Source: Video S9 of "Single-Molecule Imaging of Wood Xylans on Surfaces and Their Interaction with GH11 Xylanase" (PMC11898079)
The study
The authors use high-speed atomic force microscopy (HS-AFM) to image xylan, a plant cell wall polysaccharide from birchwood or beechwood, adsorbed from solution onto bare mica (negatively charged) or mica treated with APTES (AP-mica, weakly positively charged), and to examine what a xylan-targeting enzyme does on each surface.

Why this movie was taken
It is a zoomed-in view of beechwood xylan (BEX) on AP-mica in the presence of a GH11 endoxylanase from Neocallimastix patriciarum (about 11.8 nM, added to the liquid during the measurement), in 100 mM sodium phosphate buffer, pH 6. There are no cells and no fluorescent markers: colour reports height above the surface, from black (0) to white (7 nm). The elongated bright object is xylan; the dark surroundings are the AP-mica surface. Single panel, tapping mode. The printed clock runs from 0 to 159 s; whether 0 s is the moment of enzyme addition is not stated. Scale bar 10 nm. The scanning tip can itself disturb the sample and broadens apparent widths.

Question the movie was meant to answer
Do the size, height or shape of xylan on AP-mica change over time with the xylanase present, and if so, how and where?

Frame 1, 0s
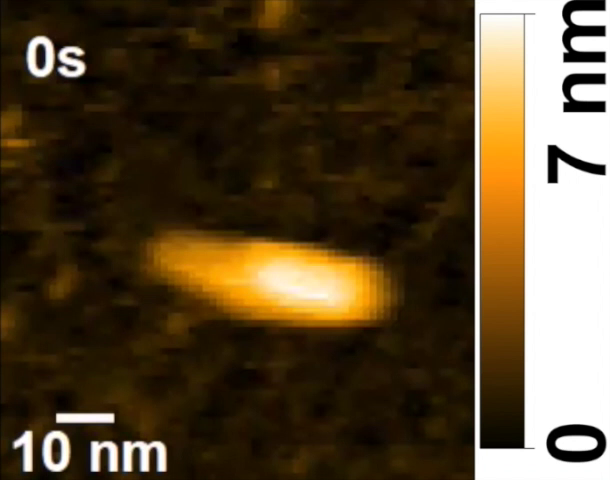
Beechwood xylan is a hemicellulose with a β-1,4-linked xylose backbone carrying 4-O-methylglucuronic acid side groups. Those acids are largely ionised at pH 6, so the weakly positive AP-mica probably holds the polymer electrostatically. Chains with few side groups can also associate with one another. GH11 xylanases are known from other work to be compact proteins, only a few nanometres across, that thread the backbone through a cleft and hydrolyse internal bonds using two glutamates, favouring unsubstituted stretches. The experiment asks whether the enzyme can reach and cut chains that are packed together and bound to a surface. Productive cutting with release of fragments should lower, narrow, shorten or split the particle.

At the start, the xylan is a single intact, elongated particle, roughly 40 nm long and just over 10 nm across, though the tip inflates that width. It is too tall for one chain, which would stand well under 1 nm: one end reaches about 6–7 nm and the tapering end about 4–5 nm. It is therefore most likely an aggregate, with more chains stacked at the thicker end. No enzyme can be identified; a bound molecule could contribute to the height, and the faint low spots nearby could be enzyme, small xylan pieces or surface roughness. One frame cannot show whether digestion has begun.

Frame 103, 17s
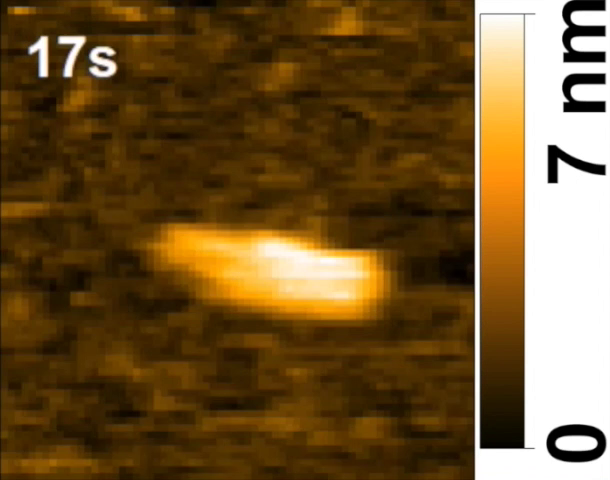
Over these 17 s the xylan aggregate resists any visible breakdown: it stays a single particle about 41 nm long, with the same thick and tapering ends, and nothing splits off. From about 12 s a low bump sits against the flank of the thick end, where a fainter spot had flickered farther out at 4–8 s. It could be an arriving GH11 molecule, a small xylan piece or the first loosened chains. At 17 s the thick end looks streaked into ridges and its edge stepped, but the bare surface is streaky too and each image is scaled to its own lowest and highest points, so this is probably unstable tip tracking rather than swelling or chain loss.

At 11.8 nM, free diffusion could bring perhaps tens of enzymes per second to a particle this size, and GH11 enzymes cut soluble xylan quickly. Stability therefore hints that few chains are accessible, because packing, side groups or surface binding block the cleft. However, isolated internal cuts would be invisible if neighbouring chains and AP-mica hold the pieces in place.

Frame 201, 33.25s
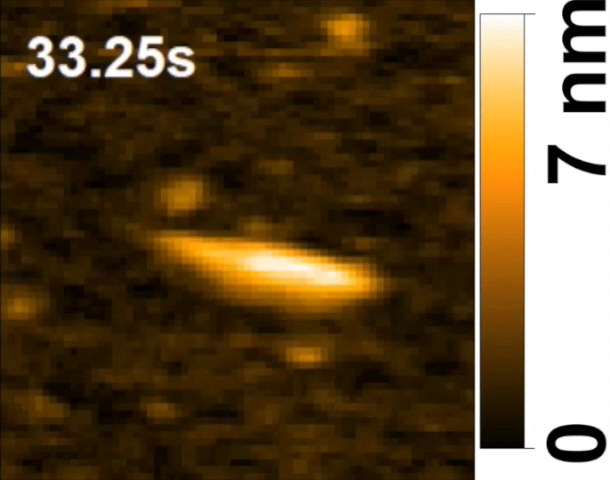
The xylan aggregate stays in one piece but suddenly looks slimmer, while small bodies settle beside it on the AP-mica. Its width at half height drops from about 9 to 5 nm at 18.5 s and recovers by about 21.5 s, then drops from about 9 to 6 nm between 26.25 and 27 s and stays near 6–7 nm. Steps this abrupt suit a changed tip better than gradual hydrolysis by GH11, although shedding of loosely held edge chains is possible.

A body about 2.5 nm high appears near the tapering end at 21 s, already separated from it by a gap. It seems to touch the xylan at 21.5–26 s, when the outline is broad, and stands clear again once the outline narrows. It was therefore probably adsorbed from solution beside the xylan rather than budding from it, and the contact reflects tip broadening. GH11 alone on bare mica is about 3 nm tall in this study, so an enzyme or a xylan piece would both fit. A second, smaller spot lies beneath the thicker half at 33.25 s. Length remains about 39–42 nm, so the tapering end has not clearly shortened.

The bump on the thick end's flank is last clear at 18.25 s.

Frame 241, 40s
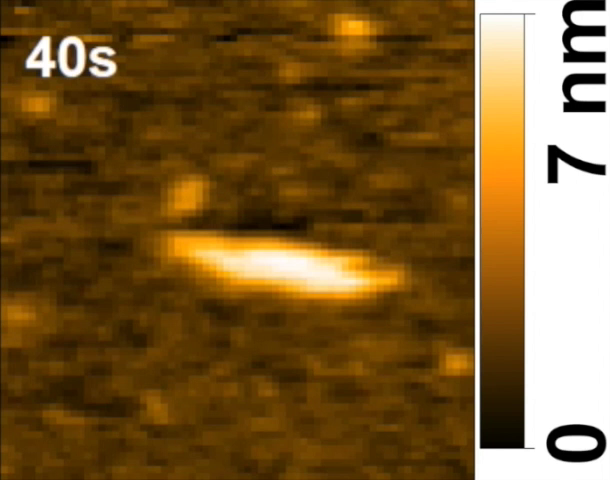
The xylan aggregate loosens at its thick end while its core holds together. That end is blunt at 35.25 s, carries a small bump at 36.5 s, and by 38 s shows a short projection angled away from the long axis. At 38.5 and 40 s a narrow projection a few nanometres long lies nearly along the axis instead. The change of direction suggests a mobile bundle of chains, since about 4 nm is too tall for one bare chain. Internal cuts by GH11 could free such a bundle, but an enzyme docked at the end, thermal fraying or dragging by the tip could look similar.

No mass loss is evident: the aggregate is still about 40 nm long, and its broader crest at 40 s coincides with a higher background reading. The compact body near the tapering end stays put, so it is probably surface-bound. The one below the thick half fades, with spots reappearing at different positions before none remains there by 38.5 s, consistent with weakly held enzyme or xylan fragments.

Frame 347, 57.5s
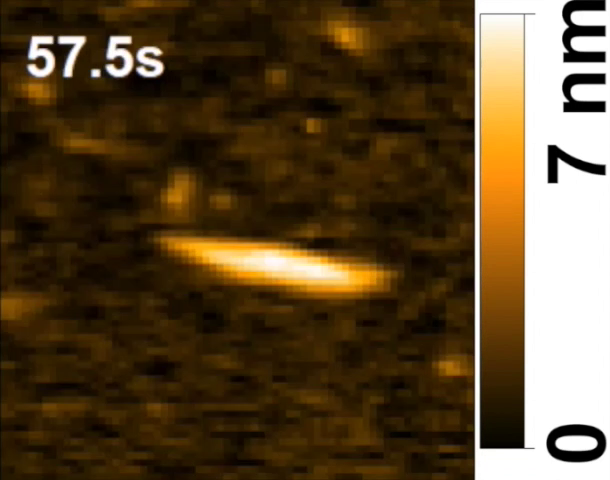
The xylan aggregate keeps fraying at its thick end without losing its core. That end is blunt at 43 s, extends a short projection at 46 s, and carries a faint curled or looped extension at 48–49.5 s. As this fades, a compact body about 2.3 nm high appears just off the same end at 50.25 s, touches or nearly touches it until 51.75 s, and is gone at 52 s, when the end shows at least two prongs. Release of a small chain bundle would give this sequence, and GH11 cutting could cause it; an enzyme that landed briefly, or a bundle whose connection lay too low to resolve, would look the same. The fork remains at 54.5 s.

By 57.5 s the fork is gone and the aggregate looks slim, about 5 nm wide at half height, yet still about 40 nm long. Neighbouring bodies shrink too, so the slimming probably reflects tip contact more than digestion.

A second low body settles beside the one near the tapering end by about 44.5 s and persists, and another appears farther out from about 48 s. Neither is seen leaving the xylan, so adsorption of enzyme or dissolved xylan fits at least as well as released fragments.

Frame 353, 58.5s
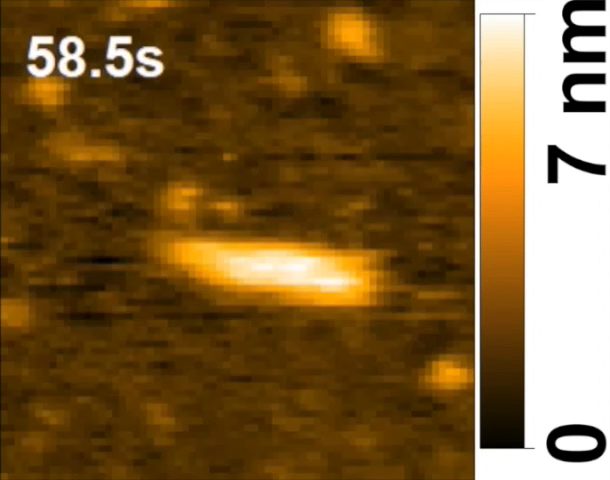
The xylan aggregate recovers its width within a second while remaining one piece about 39 nm long, which supports the earlier reading that the slimming at 57.5 s was not digestion: hydrolysed xylan would not grow back. Half-height width goes from about 5 to 7 nm, mostly between 58.25 and 58.5 s, and the separate surface bodies broaden in the same scan, so a change in tip contact explains it better than swelling or enzyme binding. The higher reading of bare AP-mica adds nothing to this, because each image is scaled to its own lowest point. The thick end changes from pointed to blunt without a clear new fork, so its chain bundles may still be shifting, but no loss of material is evident.

The two low bodies near the tapering end stay in place, appearing to touch at 58–58.25 s and then separating slightly. The elongated body farther out smears into streaks at 58 s and then takes different shapes, as expected for a weakly held, flexible xylan piece or a loosely bound enzyme jostled by the tip. Neither body visibly exchanges material with the aggregate.

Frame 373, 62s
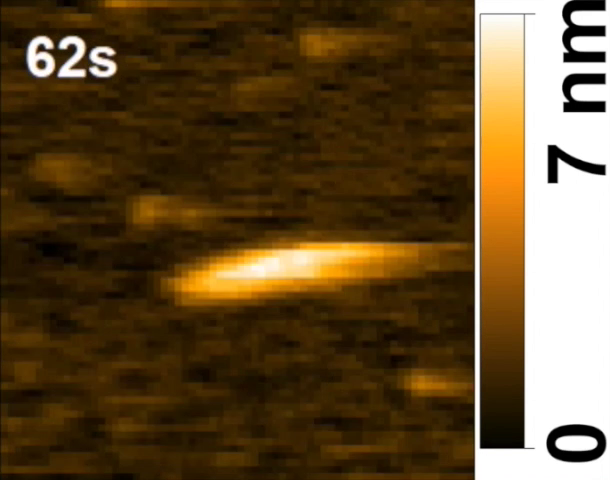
The xylan aggregate swings on the AP-mica as one coherent piece, so the contacts within it are holding better than its grip on the surface. It keeps its orientation to 61.25 s. At 61.5 s the same scan catches it in two poses, forming a V, which means it turned while the tip was crossing it rather than splitting. By 62 s the whole particle lies in the new pose, its long axis turned by about 20°. Its centre moves by only about 1 nm, and neighbouring bodies shift by a few nanometres without such a turn, so this is a pivot about the middle, not drift. The formerly tapering end has swung away from the two low bodies beside it, so that end is not permanently anchored.

No piece is left behind, so scission is not evident. The opposite end trails into a faint tail, but neighbouring bodies are smeared along the same direction, so this apparent lengthening is probably tip dragging.

The tip probably pushed a particle held by few, reversible electrostatic contacts, which phosphate buffer would screen. GH11 cutting of anchoring chains could have helped, but this movie does not show it.

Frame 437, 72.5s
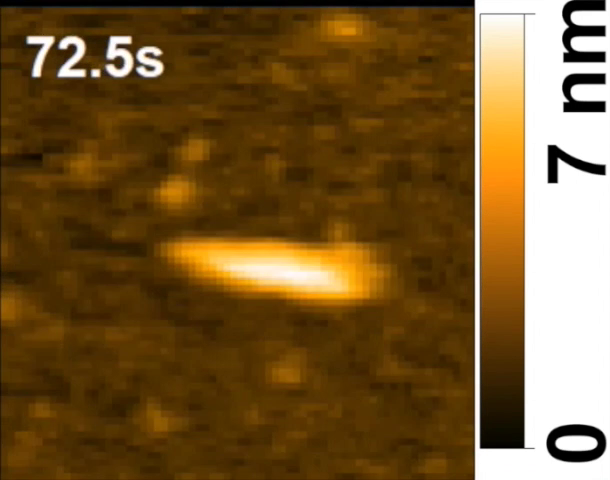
The xylan aggregate swings back: it keeps the turned pose through 62.25 and 62.5 s, reaching a turn of about 22°, then lies in its former orientation from 63 s, its tapering end again next to the low surface bodies. Because successive images show the same pose for roughly a second, the turn was a real, reversible pivot, probably tip-driven around remaining electrostatic contacts. Lasting loss of anchoring chains to GH11 now looks less likely.

Change again centres on the thick end. A short prong rises from it at 65 s, and from 65.25 s a low body, about 1.5 nm above the surface, stays against the same flank to 72.5 s. This is consistent with docked xylanase or a partly detached chain bundle. The end also shows a brief prong at 70.5 s, then a lower shoulder beside the crest at 72.5 s, suggesting local fraying. Length is now nearer 37 nm than the 40 nm seen before, a small loss that could be chains, edge rearrangement or tip contact; the particle is not split.

On the AP-mica, the small companion of the compact body is gone by 65 s, and a body about 20 nm beyond the thick end, present since about 39 s, leaves by 68.25 s, as expected for weakly adsorbed enzyme or xylan fragments.

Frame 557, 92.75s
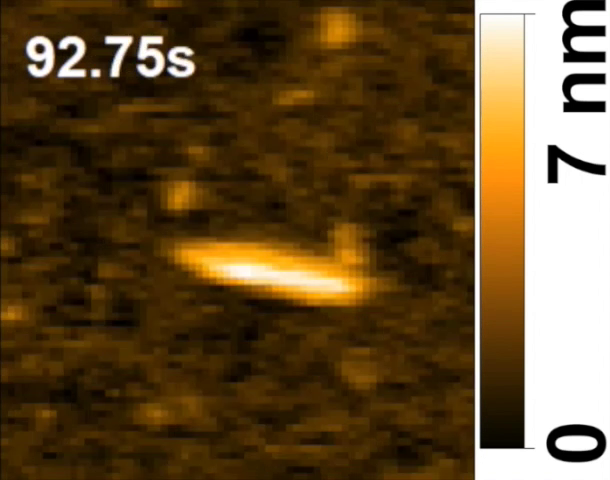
The xylan aggregate peels at its thick end while its core stays joined. The body on that flank becomes a curved arm roughly 2 nm above the surface, continuous with the end at 76 and 79.25 s. By 82.5 s only a low spot remains beside the xylan, faint through 90 s, before a connected arm reappears at about 91–92.75 s. This shape and its return at the same site favour a tethered chain bundle over a lone docked xylanase, though an enzyme may sit on it. GH11 could have freed the bundle by cutting, but tip-driven fraying remains possible.

The broad shoulder of the thick end has given way to a narrower point beside the arm, suggesting chains rearranged rather than left. The highest part of the crest now lies nearer the middle, and a shallow dip comes and goes along it, so chain packing may be shifting. The dip never becomes a gap, so scission is still not evident.

The outline shrinks modestly, from about 37 nm long and 6–7 nm wide at half height to about 35 by 5–6 nm. Neighbouring bodies also narrow, so a sharper tip contact may explain much of this, but slow trimming of edge chains cannot be excluded.

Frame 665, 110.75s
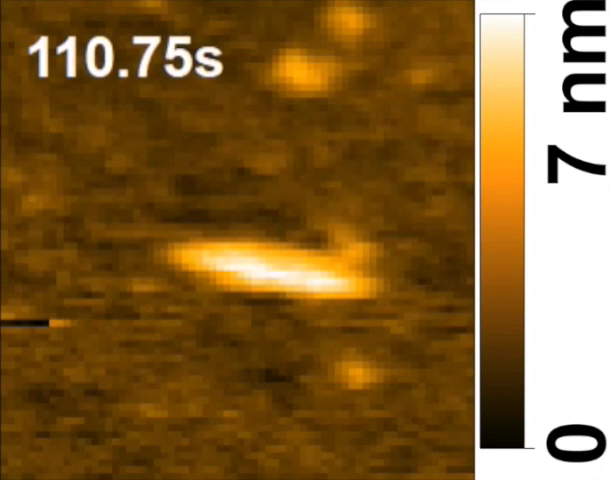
The xylan aggregate keeps its core, while the scanning tip probably relocates a body that had sat beside it for almost 90 s. The compact body near the tapering end, in place since 21 s, is whole at 109 s. At 109.25 s it is imaged only partway and then cut off; in the same scan a larger body, first seen as an abrupt bright edge, appears about 32 nm away, and by 109.75 s the old site is empty. Disappearance and arrival within a quarter of a second suggest that the tip picked the body up and set it down. The new body is taller, about 3.6 against 2.4 nm, and broader, so it may have changed shape or joined other material; coincident loss and landing is less likely. This exchange therefore says little about natural xylanase unbinding or cutting.

At the thick end, the arm fades at 98.75–101.75 s, then strengthens at the same site and lies closer along the flank by 110.75 s, which supports a tethered, flexible chain bundle. The aggregate is about 35–37 nm long, a few nanometres shorter than at the start, but steady over this interval. Its crest keeps about the same height relative to the compact body until that body leaves, which argues against flattening by digestion.

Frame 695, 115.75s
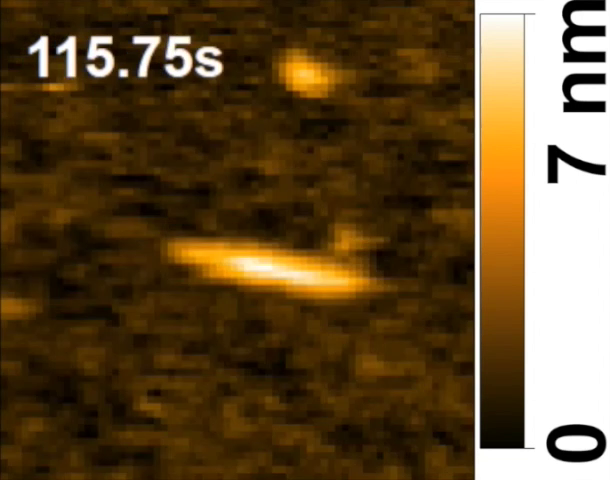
The xylan aggregate stays intact while its flexible arm and the weakly held bodies around it keep changing. The arm is joined to the thick end at 111.25 s, stands out as a short stub at 113.25 s, then weakens until only a low spot remains beside the flank at 115.75 s. It has faded and returned here before, so a tethered chain bundle that lies low or moves too fast to track still fits better than release of a cut fragment.

On the AP-mica, a body beyond the large distant one, in place since about 17 s, leaves abruptly between 112.75 and 113 s. It had stayed for some 95 s, so even long-held enzyme or xylan can come off in one step, perhaps dislodged by the tip. The large body stays put. A small body about 18 nm from the thick half persists with little change to 115.25 s and reads low only at 115.75 s, too brief to show desorption.

The aggregate is slimmer by 115.75 s, under 5 nm at half height, with its high crest confined to the middle. Lost or flattened edge chains could do this, but earlier slimming partly reversed, and its length is unchanged at about 36 nm. Digestion therefore remains unproven.

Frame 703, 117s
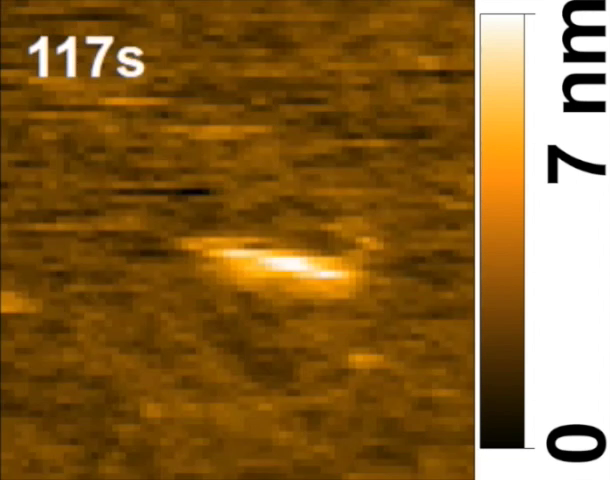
The xylan aggregate stays in one piece, while the large body resting far from it on the AP-mica leaves abruptly. That body is stable to 116.25 s; at 116.75 s it is imaged partway, ends in a sharp streak along one scan line, and is gone at 117 s. The tip probably knocked it loose or picked it up, so its loss says little about xylanase unbinding or cutting.

The aggregate's arm strengthens first, rejoining the thick end at 116.25–116.75 s as its body broadens, so the slimming at 115.75 s was again reversible. At 117 s only faint spots mark the arm, the tapering end looks thin and much shorter, and the crest appears split into ridges. That scan is streaked right across the bare AP-mica, beginning just after the tip met the large body, so altered tip contact explains the change better than sudden digestion. The higher surface reading in it is partly the display rescaling around dark streaks.

The small body near the thick half is present at its usual site from 116 s, which suggests a firmer hold than that of the bodies that have left.

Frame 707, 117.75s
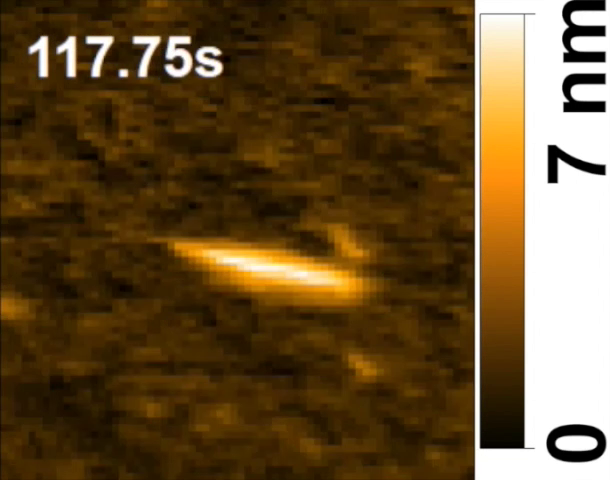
The xylan aggregate regains a continuous crest and the length it had before, about 35–36 nm, within 0.75 s, so the ridges and shortened tapering end at 117 s were not cuts. Most of the recovery is there by 117.25 s, as the streaks across the bare AP-mica also clear. That supports the tip-contact explanation: fragments released by GH11 would not reassemble this way. The crest runs unbroken through the middle at 117.75 s, and the dip seen earlier along it is absent. The outline stays slimmer than before the large body was lost, about 4.5 nm at half height against nearly 6 nm, which a tip altered by that encounter could produce without any loss of xylan.

The arm reappears beside the thick end as a low, slanted strand, faintly linked to it at 117.25 s and nearly separate at 117.75 s. Its return at the same site again favours a tethered chain bundle whose connecting part lies too low or moves too fast to resolve, although a detached piece or xylanase held on the AP-mica could look similar.

The small body near the thick half stays put, while the large distant body does not return, consistent with its removal by the tip.

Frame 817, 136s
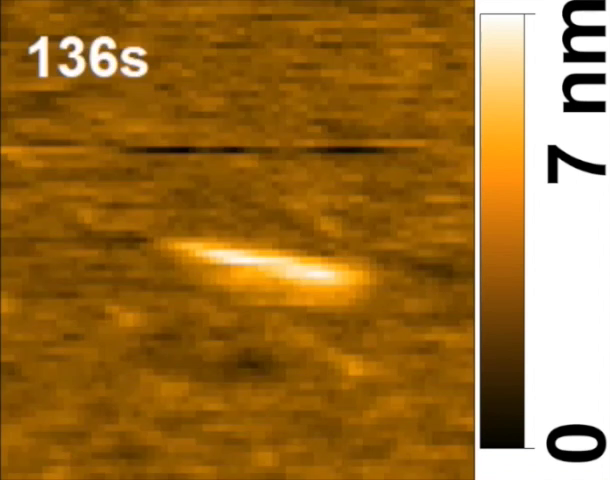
The xylan aggregate flexes and recovers without breaking. After briefly broadening at 122.25 s, it slims and bows gently at 124–126.75 s, with its tapering end looking shorter, then is straight and about 36 nm long by 130 s. A compliant bundle of chains could bend this way if its ends were weakly held, although tip dragging or scan distortion may contribute; in either case, the recovery argues against cutting by GH11. The outline is only about 4 nm wide at half height for most of this interval, so edge chains may have been lost or the tip may be sharper.

The arm fades to a low spot at 124 s, then returns as a thin arch, clearest at about 131–133 s, that seems to leave the flank and curve back toward the thick end. A strand-like loop supports a tethered chain bundle over a lone globular xylanase, though a bound enzyme remains possible.

Another low body lands beyond the small persistent one at 130 s, curved at first and compact by 133 s, and is gone by 135.25 s, a stay of about 5 s that suits loosely held xylan or enzyme. At 136 s a dark scan line resets the display's zero, so the raised surface, the faint arm and the aggregate's muted contrast do not show loss of material.

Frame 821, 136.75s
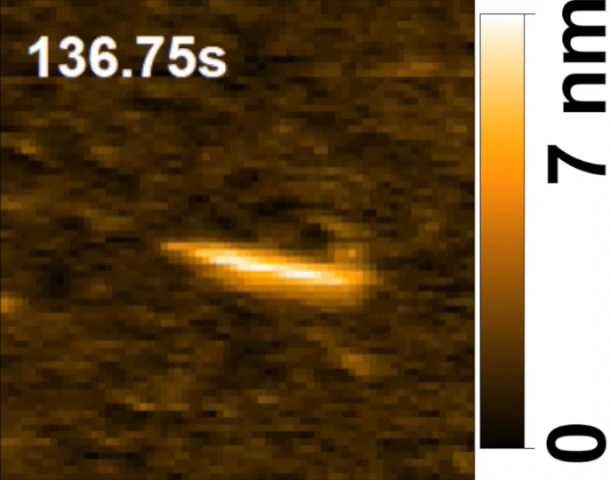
The xylan aggregate is unchanged in its core, and its arm comes back into view within 0.75 s. Once the dark scan line no longer stretches the display, a faint bent strand resolves at 136.25 s, and by 136.75 s it is a thin hook joined to the thick end. Its weakness at 136 s therefore reflected poor contrast, not loss of xylan. Attachment is now clearest at the thick end, while the other tip curves back above the flank across a low gap. This fits a tethered chain bundle with one free end at least as well as the closed loop suggested earlier.

The crest still runs along an aggregate about 36 nm long, so GH11 scission is not evident. A low shoulder on the flank away from the arm, visible at 136–136.25 s, is slimmer by 136.75 s; chains there may have shifted, or the tip contact changed.

The small body near the thick half changes from strand-like to compact and back without leaving, suggesting a loosely held xylan piece, though tip disturbance of bound enzyme remains possible. The newer body beyond it stays absent on the quieter surface, so it did desorb.

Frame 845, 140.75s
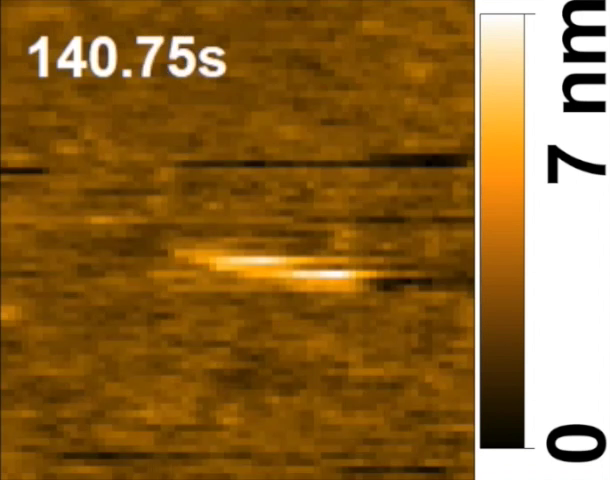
The xylan aggregate holds together through 139.25 s, when a continuous crest still runs along about 35 nm of tightly associated chains. Its apparent break-up afterwards is probably not GH11 cutting. It looks unusually thin at 139.75 s and the thick end reads lower at 140 s, yet at 140.25 s, in a quieter scan, it is whole again. At 140.75 s the crest appears as two offset ridges. These lie along the scan lines and overlap end to end, with raised material between them, while dark streaks cross the bare AP-mica and make the display read higher. Recovery in between and repeated streaking point to unstable tip tracking rather than scission, as at 117 s, though real sliding of chain bundles cannot be excluded until the surface settles.

The arm loses its clear hook after 137.25 s and becomes mostly a low spot beside the thick end, still faint at 140.75 s. A tethered bundle whose connecting part moves or lies flat remains the likeliest reading.

The small body near the thick half is compact at 138.75–139.25 s, lost from view at 140 s, visible again at 140.25 s and lost again at 140.75 s. It disappears only in the streaked scans, so it is hidden rather than desorbed.

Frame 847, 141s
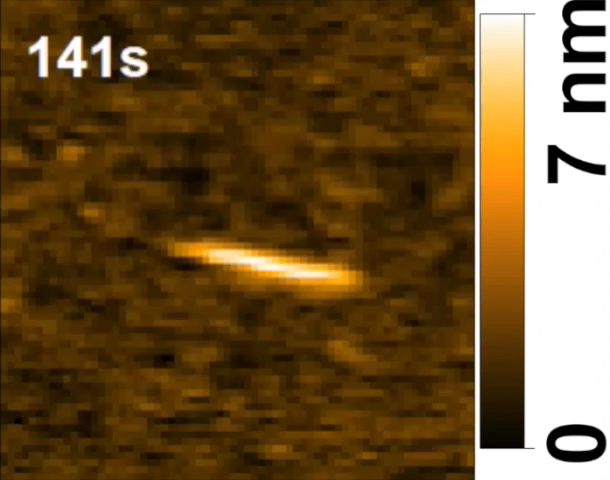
The xylan aggregate is whole again within 0.25 s: a single unbroken crest runs where two offset ridges stood at 140.75 s, and its length, about 33–35 nm, is close to that before the disturbance. The dark scan-line streaks disappear in the same frame, and the bare AP-mica reads lower as the display rescales, so the apparent break-up was a tip-tracking error rather than GH11 scission or sliding chain bundles. Cut and displaced pieces would be unlikely to realign so exactly.

The aggregate is among its slimmest so far, about 3.5 nm wide at half height, roughly a third of its width at the start. It has been slim before without lasting loss and the tip is clearly unsettled, so this alone does not show trimming of its edges.

The arm beside the thick end is not clearly resolved, even though the streaks no longer mask it. Its chain bundle may be lying flat or moving too fast to trace; release is possible, but earlier disappearances reversed.

The small body near the thick half is faintly visible again at its old site as a short strand, so it remains bound.

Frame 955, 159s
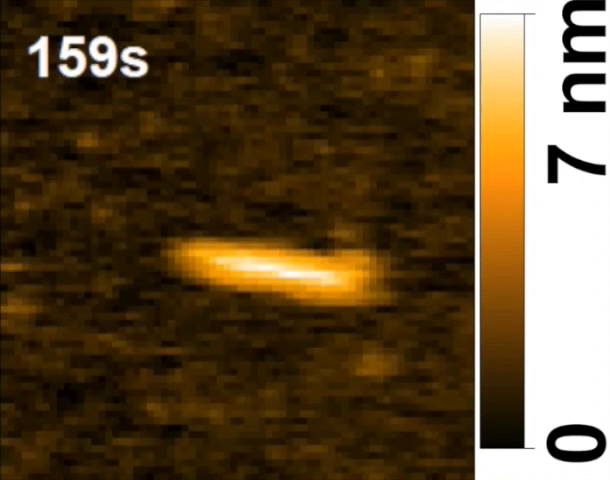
The xylan aggregate ends the movie as one piece, and its sudden re-widening shows that much of its earlier slimness was not lasting digestion. Its half-height width doubles from about 3.5 to 7 nm between 141 and 141.25 s, a single image step too fast for chains to re-adsorb along the whole particle, so the tip contact probably changed. It then stays 5–7 nm wide, is widest at 152–156.25 s with a flattened crest and a length near 40 nm, and narrows again to about 35 by 6 nm by 159 s. The nearby small body swells and shrinks in step, which supports the tip explanation, although loose chains may also spread and repack.

The arm is joined to the thick end again at 141.25 s, remains a short stub through 150 s, and is reduced to a low spot by 159 s, where that end is blunt. Its return argues against release around 141 s and again favours a tethered chain bundle. The small body persists, so it is held more firmly than the bodies that left.

Over 159 s, the outline shrank from about 41 by 9 nm, but much of the change came in reversible, tip-like steps, so net xylanase digestion is not established. Tight packing, side groups or surface binding probably limit GH11 access, but hidden cuts, slow trimming, or enzyme that never bound productively, remain possible.

